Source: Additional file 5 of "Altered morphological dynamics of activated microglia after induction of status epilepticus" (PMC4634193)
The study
The authors use time-lapse two-photon microscopy to film GFP-labelled microglia in acute hippocampal slices from mice, two days after kainate-induced status epilepticus or a control PBS injection. They ask how microglial activation relates to the motility of microglial processes, both at rest and after local stimuli.

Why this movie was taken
It is the control-animal example for the laser lesion experiment. Heterozygous CX3CR1-eGFP mice have fluorescent microglia, shown here in white on black. The field is in the strata radiatum/lacunosum-moleculare of CA1. A small region (1.6 × 1.6 µm) was illuminated repeatedly with elevated laser power; the red square is an added mark of the lesion site. Single panel; each frame is a maximal intensity projection over a 10 µm stack. The printed clock is in minutes:seconds, from -01:44 to 10:50, about 26 s per frame; negative times are presumably before the lesion. Scale bar 10 µm, pixel size 200 nm.

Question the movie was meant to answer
What do microglial cell bodies and processes do before and after a small laser lesion in control tissue, and does it depend on where they are relative to the lesion?

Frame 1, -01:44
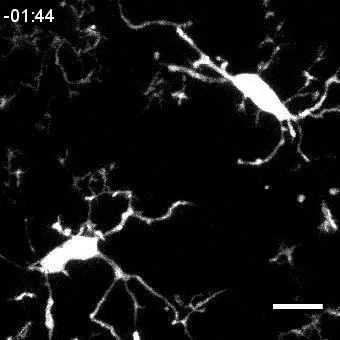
Two resident microglia are surveying CA1 neuropil, each from its own territory, and nothing in this frame suggests that either is responding to damage. GFP expressed from the Cx3cr1 locus fills their cytoplasm, so it reports cell shape rather than activity. Each has an elongated soma roughly 12-15 µm long and thin, branching processes, some ending in small bulbs or fine tufts. The isolated fragments are probably processes of these or neighbouring cells crossing the 10 µm stack. The dark space between the two cells is not empty: it holds unlabelled dendrites, axons and astrocytes, and only a few microglial tips reach its edges.

In healthy brain, microglial somata stay largely in place while actin-driven processes extend and retract, sampling synapses and extracellular space. Injured cells release ATP, and the resulting ATP/ADP gradient acts on microglial P2Y12 receptors to steer processes toward damage. The laser lesion will test that guidance: whether processes facing the injury grow toward it, whether those pointing away behave differently, and whether the somata move at all.

Here, before the lesion, the processes radiate in several directions with no shared target. That fits baseline surveillance in control tissue, though a single frame cannot show motility.

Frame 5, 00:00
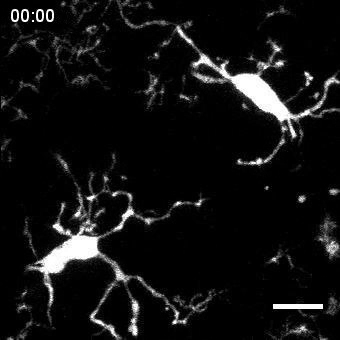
Both microglia are actively surveying the neuropil: their somata hold position while individual processes grow and shrink independently. The lower cell pushes its process in the gap forward by about 3 µm, then slows, and the tip ends as a small swelling with fine filopodia. It also sends out thin branches on the side facing away from its lower trunk, while a process beneath the soma shortens and then lengthens again. Meanwhile the upper cell withdraws a process beside its long trunk by roughly 5 µm and builds a small tuft on the opposite flank, yet its curved process barely changes. Its soma flank facing the gap is also busy: a branched sprout reaches about 4-5 µm out at -01:18, shrinks to small knobs and is almost gone by 00:00. One fine branch near the curved process vanishes within 26 s, so it may have left the stack rather than retracted.

This mix of gain and loss probably reflects local actin assembly and disassembly in each tip. Neither the advance nor the flank sprouts are evidence of attraction, because other tips move in unrelated directions, the sprouts are withdrawn again, and no damage response is visible at time zero.

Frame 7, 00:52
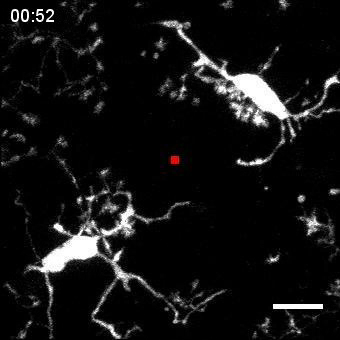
The injury now polarises both microglia: they rapidly build new membrane on the lesion-facing side and give up processes elsewhere, while their somata stay put. By 00:26 the upper cell's lesion-facing flank, almost bare at 00:00 after its earlier sprouts withdrew, has put out new short projections. By 00:52 these form a fringe of bulbous protrusions about 14 µm wide, reaching up to 5 µm from the soma, far more than the few sprouts seen during surveillance. The lower cell thickens around its branch point and fills the nearby loop with small tufts.

Meanwhile the upper cell's opposite tuft collapses to a spike and its distal trunk process loses roughly 10 µm; the lower cell loses most of a process beneath its trunk. Both losses leave thickened stumps, which favours fast withdrawal, though at 26 s a small focal shift may contribute.

ATP from damaged tissue probably reaches both cells within seconds, and P2Y12 signalling then directs actin assembly toward the source; in other slices, blocking actin polymerisation stops this recruitment to a laser injury (PMC7769883). Existing tips do not lead: the curved process barely changes, and the lower cell's process in the gap shortens by about 2-3 µm, supporting the view that its earlier advance was surveillance.

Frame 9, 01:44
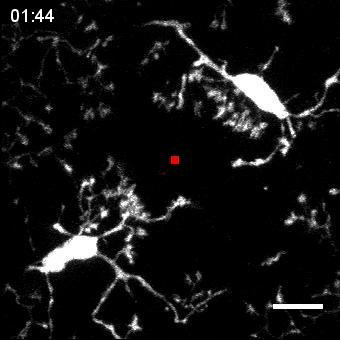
The two microglia are turning their first burst of sprouting into a directed advance, sending many small tips toward the injury while their somata remain in place. The upper cell's fringe moves about 3 µm closer to the lesion in 52 s. A dim zone crossed by faint threads opens behind it, so the bulbous tips probably ride on thin stalks. The lower cell breaks up its process loop into a dense tuft that fans toward the lesion.

Existing processes now join in: the process in the gap hardly lengthens but swells into a lobed tip, and the curved process enlarges its end, gains about 1 µm and sprouts near its bend. Both probably reflect local actin assembly driven by P2Y12, though the movie does not label either.

More distant processes change too. Beyond the upper cell's trunk, fine branches roughly 20 µm or more from the lesion acquire bulbous tips, so a third microglial arbor may be sensing the injury.

The loss elsewhere is selective, which tempers my earlier wording: a faint process on the lower cell's far side fades, but its thick lower branches and the upper cell's far-side spike persist. The converging tips have not reached the lesion.

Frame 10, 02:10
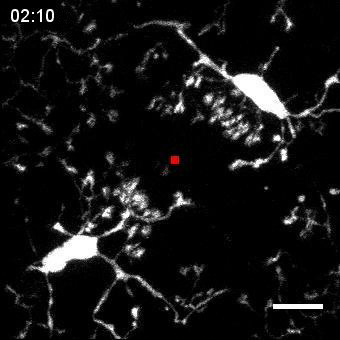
Both microglia are now sorting their sprouts into separate projections that advance on the injury, while the somata hold still. The upper cell's fringe resolves into parallel bulbous fingers aimed roughly at the lesion, and its front gains about 1-2 µm in 26 s. The longer process beside it hardly advances, but its tip swells as its stalk thins, perhaps because cytoplasm is moving into the tip.

The lower cell's tuft divides into rounded lobes and gains about 1 µm. Its process in the gap forks, with the new lobe on the lesion-facing side, as expected if P2Y12 signalling biases actin assembly within a single tip. The curved process only bends slightly. A faint patch newly appears beside the lesion, two minutes after the injury. That delay makes immediate damage autofluorescence an unlikely source and favours a fine tip, though nothing visible connects it to a cell.

The upper cell's distal trunk process is growing out again, by about 2-3 µm in 26 s, as its thickened stump thins. That pace matches the other tips, so the earlier loss could have been a real withdrawal rather than a change of focus.

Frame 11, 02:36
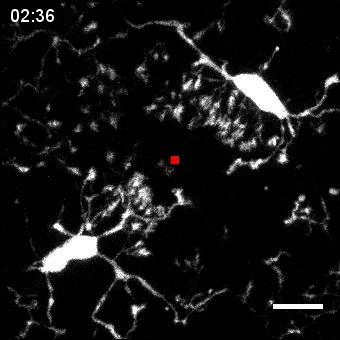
Both microglia continue to push separate tips toward the injury, at about 1-1.5 µm in 26 s, while their somata remain anchored. The upper cell's fringe advances across its whole width, and elongated streaks now trail its bulbs, supporting the earlier idea of tips riding on stalks. The lower cell's tuft gains about 1 µm and opens at its base into thin strands that trace back to its branches.

The process in the gap now favours one side of its fork: the lesion-facing lobe thickens and broadens while the other thins, as expected if P2Y12 signalling concentrates actin assembly up the gradient. Its net advance is under 1 µm. The curved process extends under 1 µm and angles past the lesion, so not every tip is well aimed.

The response is not confined to lesion-facing surfaces. At the end of a thick branch on the lower cell's far side, a fine shoot with a small tip lengthens about 2 µm toward the lesion while the branch itself stays put. Fragments beyond the upper cell's trunk also swell, and one moves roughly 1 µm lesionward, strengthening the case for a responding third arbor. The faint signal beside the lesion has shifted but remains unconnected.

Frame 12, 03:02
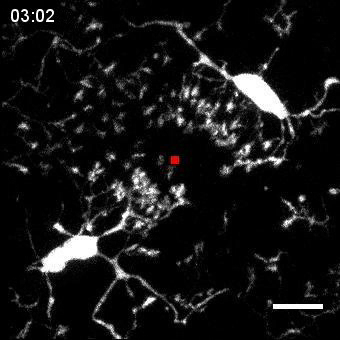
The microglia are closing in on the lesion from several sides, and more of their tips are now steering toward it while both somata hold still. The upper cell's fringe gains about 1-1.5 µm, much as before, and the lower cell's tuft gains nearly 1 µm while widening toward the process in the gap. That process splits its lesion-facing lobe into a bulbous cluster, while its other branch hardly changes. Growth there probably goes into branching more than elongation.

The curved process swings its swollen tip toward the lesion, above a thinner neck. So its earlier angle past the lesion was temporary, as expected if receptors at the tip keep rereading the gradient and redirect actin assembly.

Small tips multiply beyond the upper cell's trunk, strengthening the case that another arbor responds. The faint signal beside the lesion changes shape within 26 s, which favours fine tips over fixed autofluorescence, though it is near noise. The larger fronts remain several micrometres away.

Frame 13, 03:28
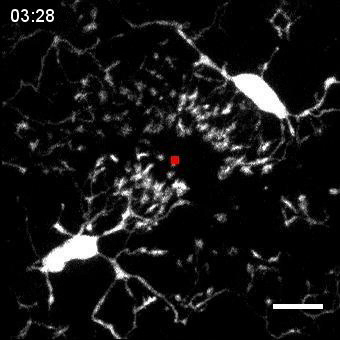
The microglia are tightening a ring of tips around the injury, with both somata still anchored. The upper cell's fringe gains about 2 µm, no slower than before, and the zone behind it is left with only sparse threads. The lower cell's tuft loosens from a compact mass into elongated fingers, several aimed at the lesion, while branches on its flank lengthen by roughly 2 µm. On the side between these two cells, the presumed third arbor's small tips now spread through the corridor as a looser, dimmer front, so at least three arbors are probably converging.

The process in the gap now commits to its lesion-facing cluster, which brightens and moves about 1 µm closer while losing its visible link to the parent shaft. A thin neck probably remains; the other branch stays put. The curved process enlarges into a lobed end but heads slightly past the lesion again, so its aim still fluctuates.

Beside the lesion, the faint signals condense into discrete spots, further favouring fine tips, and one lies near the lesion's edge. First contact is possible, but unproven.

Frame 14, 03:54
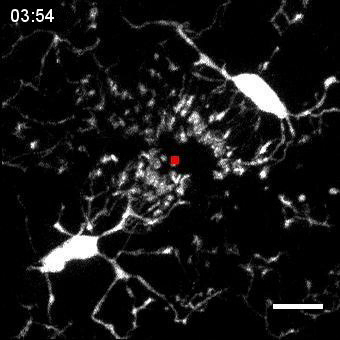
The microglia keep closing the ring, and the lower cell's tips now crowd to within roughly 2-4 µm of the lesion while both somata stay anchored. Its separate fingers widen into a nearly continuous mesh of rounded lobes, which now surrounds most of the faint spots nearby. This supports reading those spots as leading tips. The lesion-facing cluster opens into forked arms and gains about 1-1.5 µm, while its sister branch stays put.

The upper cell's fringe gains another 1-2 µm, and streaks aligned with its advance follow behind, probably younger tips or swellings travelling along the stalks. The curved process also gains about 1 µm while dividing into several lobes, so it is branching and advancing together.

The steady pace this close to the source suggests that the ATP signal, presumably read through P2Y12, still guides tips. The spot at the lesion's edge has not moved in 26 s, but nothing was visible there during the first minutes after the injury. A leading tip is therefore more likely than fixed damage fluorescence, although the mark hides the lesion itself.

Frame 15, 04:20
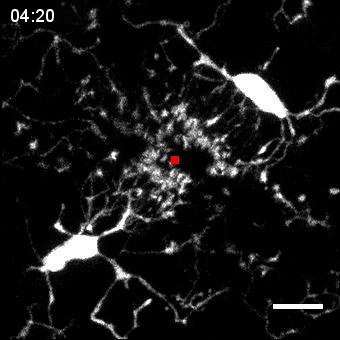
The fronts now meet on one side of the lesion, while both somata remain anchored. The upper cell's fringe gains another 1 µm or so, and its tips run into the lower cell's mesh, bridging the dark corridor that separated them at 03:54. Tips of the presumed third arbor lie in the same corridor, so the bridge may have three contributors. The opposite side stays open, although the lobed end of the curved process also moves about 1 µm inward.

The lower cell slows unevenly: the tips on its process in the gap, now the closest, gain only about 0.5 µm, while its main tuft still advances. The forked arms fold into a compact cluster and the mesh thickens, leaving thin strands behind it. Tips that arrive first are probably packing together, perhaps because the ATP gradient flattens near the source, while more distant ones catch up.

Beyond the upper cell's trunk, scattered spots line up into lesion-directed streaks, some apparently continuing a distant thin process, which strengthens the case for a third arbor. The far-side shoot of the lower cell, now about 17 µm from the lesion, shows a continuous thin stalk back to its branch. The spots beside the lesion persist, so contact remains unproven.

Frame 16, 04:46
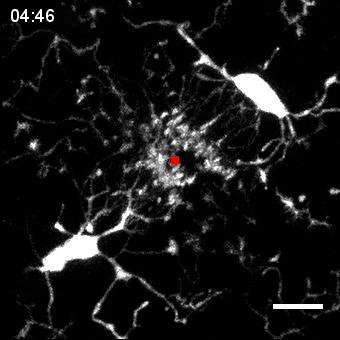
The microglia are turning a loose ring of tips into a compact shell around the injury, emptying the territory behind it while both somata stay anchored. The lower cell draws its broad mesh into a dense band within about 5 µm of the mark. Its leading lobes fill most of the remaining gap on their side, so slower advance near the lesion does not stop them from closing in. The tips left behind are sparse, as expected if cytoplasm and membrane shift into the front.

The upper cell's front advances about 1 µm. One thick swelling behind it shifts by only about 1 µm along its line as it narrows into a tapered streak; a tip being stretched or drained into its stalk fits as well as cargo sliding along it. The lobed end of the curved process speeds up, advancing about 2-2.5 µm, and loses its visible link to its shaft, probably keeping only a thin neck. The open pocket beside the lesion narrows to about 3 µm, but the mark still hides any contact.

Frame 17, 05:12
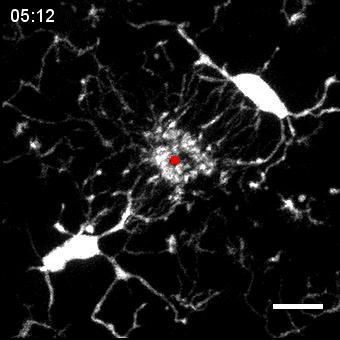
The microglia have now joined their tips into a nearly complete shell around the injury, with both somata still anchored. The lobed end of the curved process does the most: its rear draws in by about 4 µm while its leading edge gains about 2.5 µm, its fastest step, so it compacts as it advances and merges with the lower cell's lobes. This seals the gap in the ring and shrinks the dark pocket beside the lesion to about 2 µm. Because this late arm speeds up while the nearest tips slow, all sides reach the lesion together.

The upper cell's front also moves inward, roughly 1 µm, but two streaks behind it stay almost in place, so such swellings do not slide steadily along stalks. Clearer threads span the zones behind both fronts, and one reconnects the lower cell's trailing cluster to its shaft. A faint haze likewise bridges the curved process to its end, supporting a thin neck. The lower cell's far-side shoot has stopped about 15 µm short.

As cytoplasm concentrates in the tips, the cells are probably walling off damaged tissue with processes alone. Whether they touch it remains hidden.

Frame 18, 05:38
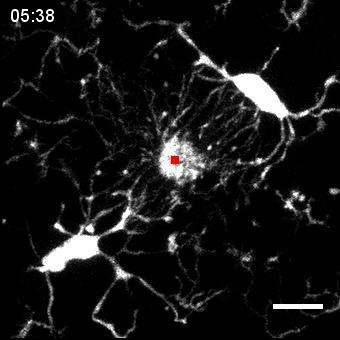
The microglia are collapsing their hollow shell into a dense plug over the injury, with both somata still anchored. The pocket beside the mark fills within 26 s, while the outer width of the tip mass falls from about 13-14 to 9-10 µm. Tips are therefore converging, not just brightening in place. The upper cell's front draws in about 2 µm and the rear edge of the curved process's lobes about as much, whereas the lower cell's side was already close and mainly densifies.

The plug is uneven: it saturates around the mark but stays looser toward the curved process, whose tips arrived last. Behind it, the stalks now stand out as radial threads, probably because their cytoplasm has moved into the tips. The lower cell's trailing cluster does not advance, and thins into fine branches.

The upper cell also shows faint strands beneath the curved process, reaching toward the plug; they could be new growth or a focal change. Contact with damaged tissue is now likely, although the projection could stack tips above or below it.

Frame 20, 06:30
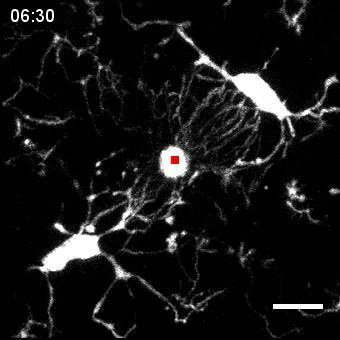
The microglia finish sealing the injury with a compact plug of process tips, and both somata remain anchored. By 06:04 the loose mass has shrunk from about 9-10 µm to a sharp-edged plug of roughly 6-7 µm, which then holds nearly the same size. The side nearest the curved process collapses by about 2.5-3 µm while the opposite edge barely moves, so the last tips to arrive are drawn against those already there. Actin-driven advance, perhaps with stalk contraction, could do this, but saturation hides how the tips are packed.

Most trailing bulbs disappear, and the upper cell's stalks now read as thin, continuous threads converging on the plug. The faint strands beneath the curved process form a near-continuous bridge to it, favouring real processes over a focal change.

Commitment is selective: the upper cell's process beside the curved one thins to a stub of about 3 µm plus faint distal threads, and many strands from the presumed third arbor fade near the lesion, by withdrawal, thinning or loss of focus.

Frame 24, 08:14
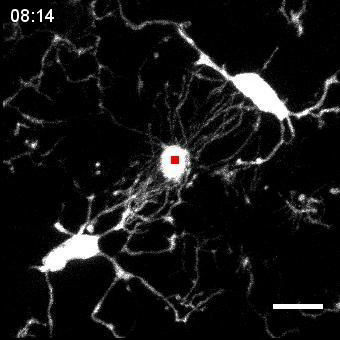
The microglia have stopped closing in and are consolidating: the plug stays about 6-7 µm wide while its supply lines reorganise behind it, with both somata still anchored. The upper cell's many threads resolve into fewer, clearer strands separated by dark gaps, so it is probably retracting or merging surplus stalks. The lower cell does the opposite. Its strands thicken and multiply, mostly after 07:22, and reach the plug by 08:14, raising GFP signal between soma and plug about 1.7-fold while its far side stays unchanged. Its trailing cluster slims into a hooked process. Either new processes are arriving or cytoplasm is refilling existing stalks. The plug lengthens by about 1 µm on the flank where strands from this cell arrive, perhaps because they add material there.

Beyond the upper cell's trunk, the presumed third arbor loses most fine strands but keeps one thin thread, traceable almost to the plug by 07:48. This refines my last note: its response is pruned rather than abandoned. A tuft on the far side of the curved process spreads into fine radiating tips without aiming at the lesion, which fits continued local surveillance.

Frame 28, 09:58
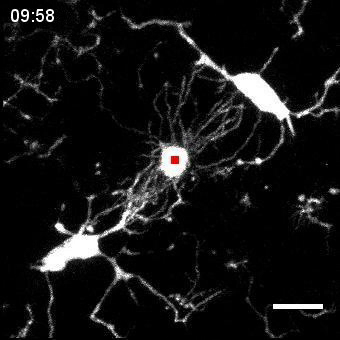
The microglia are now maintaining the seal rather than extending it: the plug draws its longer flank back by under 1 µm and becomes rounder, about 6-7 µm across, and both somata remain anchored. Short strands, about 2-3 µm long, appear on the plug's flank away from the curved process, either as new side projections or as arriving stalks that have become visible.

The lower cell keeps its dense lesion-directed strands while losing a side branch. Its roughly 10 µm hooked arm survives at 08:40, then breaks into separate remnants by 09:06. Because pieces remain at both its base and its bend, local thinning or a focal change fits better than steady withdrawal from the tip. The cell may be reallocating cytoplasm to its lesion-facing branches, but GFP alone cannot show that transfer.

The upper cell's retained strands also brighten, by roughly 40%, so both cells now reinforce fewer, stronger links. One strand arcs from its soma flank past the end of the curved process and becomes continuous with the plug. The curved process itself keeps its two swellings and does not lengthen, so its shaft remains while a newer process makes the connection.

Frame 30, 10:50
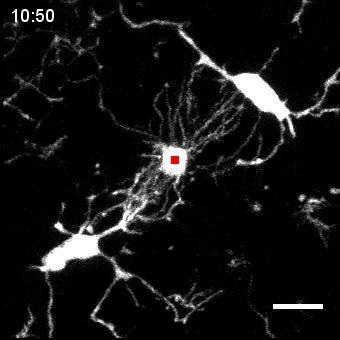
The microglia hold the seal to the end of the movie, with a plug of process tips about 6 µm across and both somata still anchored. The plug becomes squarer but its width changes by only about 0.2-0.4 µm, within its recent fluctuation, so it is stable rather than clearly tightening. A lower-cell strand thickens where it meets the plug. The thin thread from the presumed third arbor becomes clearer along its whole length to the plug, so that arbor probably contributes to it.

Not all links are equally firm. The upper cell's arcing strand beside the curved process persists near the soma but breaks into fainter segments over its last few micrometres before the plug. Thinning, withdrawal or a focal change could explain this.

Away from the injury, a small tuft shifts and rounds up and the lower cell's fine far-side shoot fades, while the thick far-side branches remain, suggesting that late or distant responses are given up and local surveillance continues. Across the movie, lesion-facing processes converge within about six minutes; thick far-side branches keep their positions, and the fine shoot that one of them sent toward the lesion never arrived.

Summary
Microglia guard CA1 by keeping their cell bodies in place and moving their processes. Before the lesion (-01:44 to 00:00), two GFP-filled cells extend and retract processes with no common target. By 00:26-00:52, lesion-facing surfaces sprout bulbous tips, which then advance on thin stalks. Most fronts gain roughly 1-2 µm per 26 s; the nearest go slower, and the last arm, at the curved process, speeds up to about 2.5 µm. A presumed third arbor joins from farther out. The fronts meet on one side at 04:20, nearly encircle the injury at 05:12, collapse over it at 05:38 and form a compact plug about 6-7 µm across by 06:04. The cells retain this plug to 10:50 while pruning some supply strands and thickening others.

In other slices, process recruitment to laser injury needs actin, and guidance by ATP needs P2Y12 (PMC7769883). In this study's other control movie, a P2Y12 agonist alone draws processes in as a ring. Neither is labelled here, so the mechanism is inferred. Walling off damaged tissue is the likely function; the movie does not show whether the plug protects tissue or engulfs debris.

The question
Both somata stay anchored from -01:44 to 10:50. Processes survey without shared direction before the lesion, then those facing it sprout, converge and hold (00:52, 02:10, 03:54, 05:38, 10:50). Side matters, but not absolutely: thick far-side branches keep their positions, yet a fine shoot from one of the lower cell's grows about 10 µm toward the lesion, stops near 15 µm at 04:46-05:12 and later fades.

Distance matters mainly for timing. At 01:44 the fronts lie about 8 µm (process in the gap), 11 µm (lower tuft) and 12-13 µm (upper fringe, curved process) away. By 04:46 the first three have advanced at about 0.9, 1.2 and 1.4 µm per 26 s, while the curved process starts slowly and accelerates late. All reach within about 3 µm at 05:12, so arrival is synchronous. Both somata lie about 20-30 µm away, so dependence on soma distance is untested. One lesion and under two minutes of baseline cannot establish how typical this is.

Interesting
1. Cells build many new tips rather than mainly lengthening old branches. A soma flank that earlier carried only a few transient sprouts becomes a fringe by 00:52, while the curved process still holds much of its original shape at 10:50. Local membrane delivery and actin assembly may do the work. Confidence is high for the sprouting, low for the mechanism. Test with membrane and F-actin reporters plus P2Y12 or actin inhibitors.

2. Near tips slow while far tips catch up, then the plug compacts from 9-10 to 6-7 µm between 05:38 and 06:04 and stops, well wider than the 1.6 µm target. Tips may adjust speed to a changing gradient or to each other; plug size may reflect damage, crowding or contraction. The timing and compaction are fairly certain, their causes unknown. Vary laser dose, add steady agonist after the lesion and inhibit myosin II.

3. Neighbouring arbors share one plug. The presumed third keeps one thread while losing most others, and the far-side shoot stalls as the ring closes. Closure could lower the attractant and halt latecomers. Confidence is moderate for sharing, low for suppression. Label cells in different colours, image ATP and a deeper stack, and ablate one responder.

